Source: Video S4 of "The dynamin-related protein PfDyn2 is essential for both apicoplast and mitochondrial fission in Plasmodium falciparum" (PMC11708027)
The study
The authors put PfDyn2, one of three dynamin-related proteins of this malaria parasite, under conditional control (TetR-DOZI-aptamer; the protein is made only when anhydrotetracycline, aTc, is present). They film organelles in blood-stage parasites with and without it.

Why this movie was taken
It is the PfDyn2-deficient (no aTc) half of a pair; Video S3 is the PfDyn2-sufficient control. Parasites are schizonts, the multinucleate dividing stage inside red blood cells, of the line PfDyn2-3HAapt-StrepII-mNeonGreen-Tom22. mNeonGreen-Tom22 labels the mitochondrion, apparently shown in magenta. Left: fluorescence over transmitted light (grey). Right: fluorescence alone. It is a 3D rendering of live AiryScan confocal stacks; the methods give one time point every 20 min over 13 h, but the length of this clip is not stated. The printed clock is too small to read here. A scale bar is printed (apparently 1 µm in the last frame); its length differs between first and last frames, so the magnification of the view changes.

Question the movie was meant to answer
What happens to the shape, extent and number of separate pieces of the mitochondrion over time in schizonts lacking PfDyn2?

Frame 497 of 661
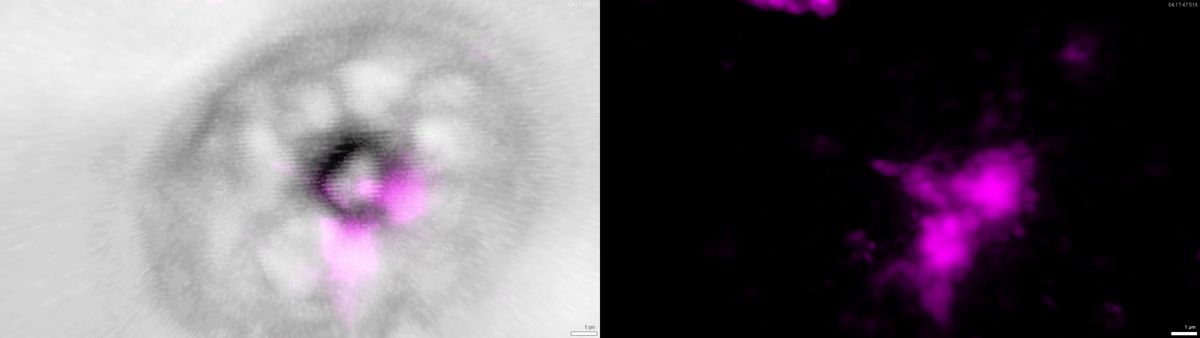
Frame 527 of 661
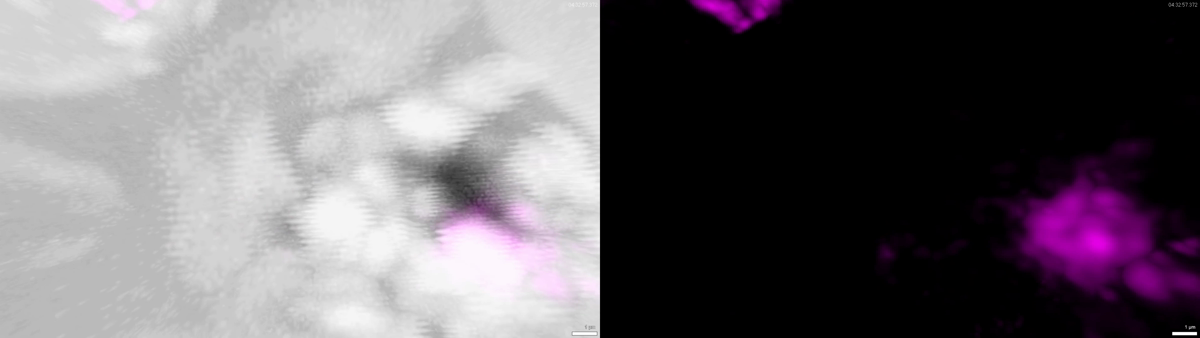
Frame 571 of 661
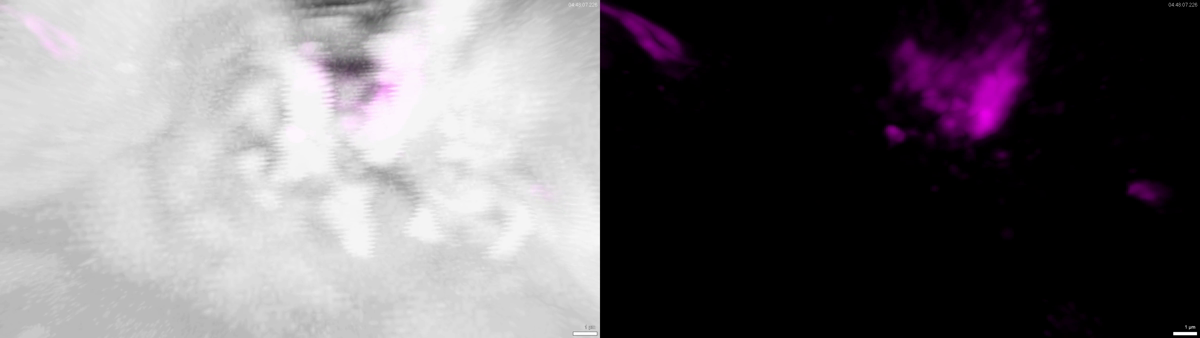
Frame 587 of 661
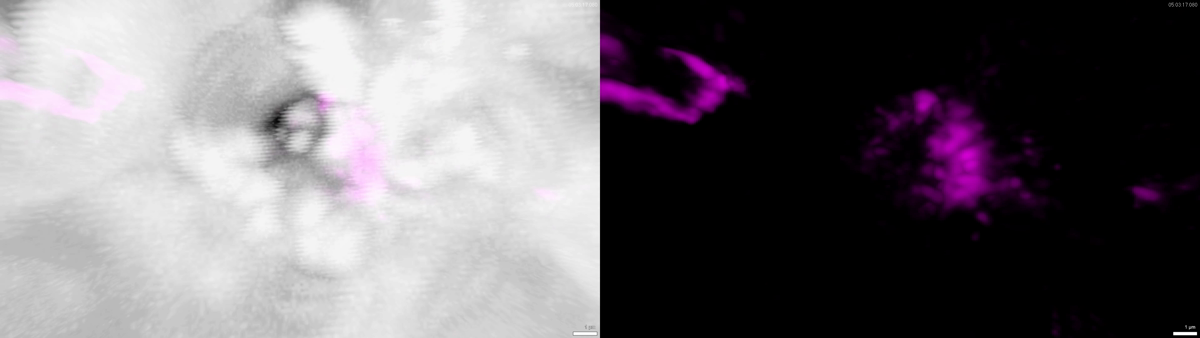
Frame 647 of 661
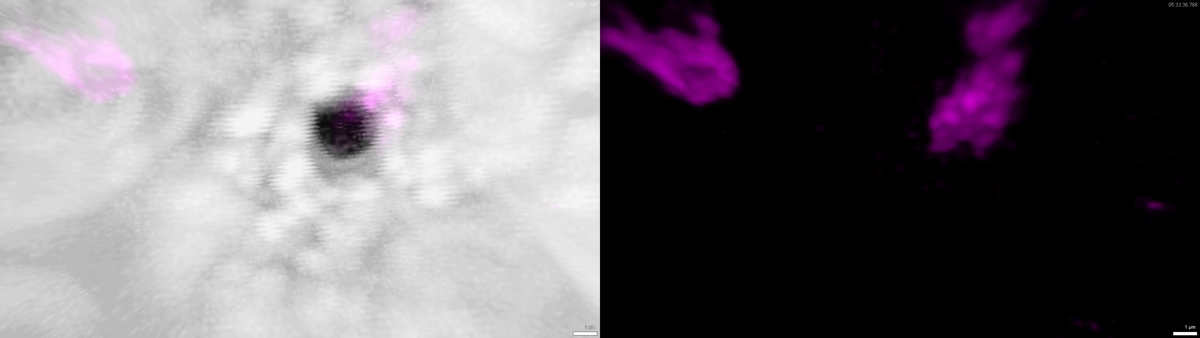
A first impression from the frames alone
Probable merozoites form while most mitochondrial label stays in one mass by the hemozoin. Seen: after the smooth parasite outline is lost, many rounded bodies crowd the hemozoin. Most carry no visible Tom22 label, while one lumpy mass keeps most of it through every later time point and ends as a column touching the hemozoin. Known: normal merozoites each receive a mitochondrion, and little mitochondrial material is left in the residual body. Inference: without PfDyn2, segmentation appears to run to its end without a checkpoint for mitochondrial division, leaving the organelle in or next to the residual body. The unlabelled bodies could be daughters with no mitochondrion. The neighbouring cell keeps bright label, so field-wide label loss does not explain this.

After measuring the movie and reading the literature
Undivided mitochondrion stays behind among malaria daughter cells
In one filmed malaria parasite lacking the protein PfDyn2, after the parasite bursts out of its red cell the mitochondrial label stays mostly in one mass near the pigment while most round bodies around it show no label; the paper already reports this kind of failure and explains it as blocked, not normally completed, cell separation.

What this movie cannot show comes first. It has no membrane, nuclear or residual-body marker, so it cannot establish that the rounded bodies are merozoites or that any lacks a mitochondrion. The one test available for the second point came out against it: after rupture, bodies in the PfDyn2-sufficient control are also mostly unlabelled (10/27, 2/17 and 12/49 labelled, against 9/23, 4/28, 4/21, 5/18 and 3/31 here).

A dividing malaria parasite normally cuts its branched mitochondrion into one piece per daughter before the daughters separate (Fig S9). In this one schizont without PfDyn2 that division is not seen. From frame 527, rounded bodies crowd the hemozoin. In 5 of 5 time points the largest piece holds over half of the label: 0.68-0.99 at a middle threshold. The right-hand control cell gives 0.24-0.58 in 13 of 13 sampled frames, so the method does detect division. The contrast has limits. At a high threshold the mass falls to 0.57-0.70 in the last three time points. At a low threshold the control reaches 0.93 in one frame. The other control cell gives 0.61-0.67 before rupture and 0.74-0.84 once only two or three pieces remain. The neighbouring cell shows no downward trend, which argues against bleaching. Contact with the hemozoin is seen only in projection.

The second deficient cell (Video S6) agrees. At its end the largest mitochondrial piece holds 0.72-1.00, against 0.34-0.43 in its control S5 at the two lower thresholds; at the highest S5 rises to 0.83-0.85 because few pieces remain. Basal rings stay clumped in S6 and scatter in S5. The deficient apicoplast movie ends in a similar collapse.

The paper already reports this. It prints these late frames in Fig 3A and says the mass is unchanged for over an hour after egress. It scores mitochondrial segregation in 93% of control and 1.6% of deficient schizonts. Fig 4A, with an inner-membrane marker, shows amitochondrial merozoites with closed rings and mitochondrial material in the residual body. The nearest other paper I opened, on PfAnchor, describes the same two classes of daughter for the apicoplast.

The first reader's interpretation is half right. Organelle left at the residual body and daughters without mitochondria are established by the paper, in other cells. But the paper finds segmentation blocked by undivided organelle, with only a few amitochondrial merozoites packaged. 'No checkpoint' is untested here and in the paper.

Incidentally, the movie's clock steps by about 15 min to 5:33, while the legend and Fig 3A count 20 min steps to 7:20. Durations change; the conclusion does not.

Verdict: real, and already in the source paper.

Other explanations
1. Display threshold or depth hides label in daughters: about 0.35 as a contributor to the unlabelled bodies. For: control bodies are mostly unlabelled too (10/27, 2/17, 12/49). Against: it does not explain the persistent mass in 5 of 5 time points.
2. Some rounded bodies are partly unsegmented lobes or neighbouring cells: about 0.4 for some. For: merged merozoites in Fig 4A middle row. Against: Fig 4A bottom row shows separate IMC1g-bounded cells. Needs a membrane marker; cannot be run.
3. Field-wide bleaching: about 0.05. Neighbour shows no trend.
4. Death or light damage after rupture as the main cause: about 0.1. For: the mass dims and becomes granular. Against: it was already one piece before rupture (0.95-1.00 at the 11 time points sampled from frame 197 to 497, threshold 60).
5. No checkpoint linking mitochondrial inheritance to separation: about 0.1. No experiment here separates a checkpoint from a mechanical block. For: amitochondrial merozoites do complete packaging in the paper.

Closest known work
PMC11708027 (source, opened): the same finding with IMC and nuclear markers; it attributes stuck merozoites to a blocked basal ring and calls free amitochondrial merozoites few. Nothing qualitative is left as new.
PMC12083691 (PfAnchor preprint, passages opened): nearest other paper. Same two classes of daughter for the apicoplast - tethered by a collapsed undivided organelle, or separated without one - while mitochondria divide normally.
PMC6448817 (Toxoplasma DrpC, passages opened): a dynamin-related protein needed for mitochondrial fission; my keyword search found no passage on daughters without a mitochondrion.
PMC4853479 (PfMOP, abstract opening only, not opened): incomplete segmentation leaving an agglomerate, with the cause in the IMC.

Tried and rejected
Unlabelled bodies as evidence of absent mitochondria: rejected, control fractions are similar. Bleaching: neighbour shows no trend. Camera moves: large frame differences match view changes and time-point steps, so the range counts as five time points. Ring marker test in S6 against S5: rings in S6 stay in 3-7 clumps at frames 530-541 at thresholds 30 and 60 (one to seven pieces overall), largest 0.54-1.00; in S5 they spread into 10-13, largest 0.23-0.29. This supports stuck daughters in 1 deficient cell, but not for S4 itself, which has no ring marker.

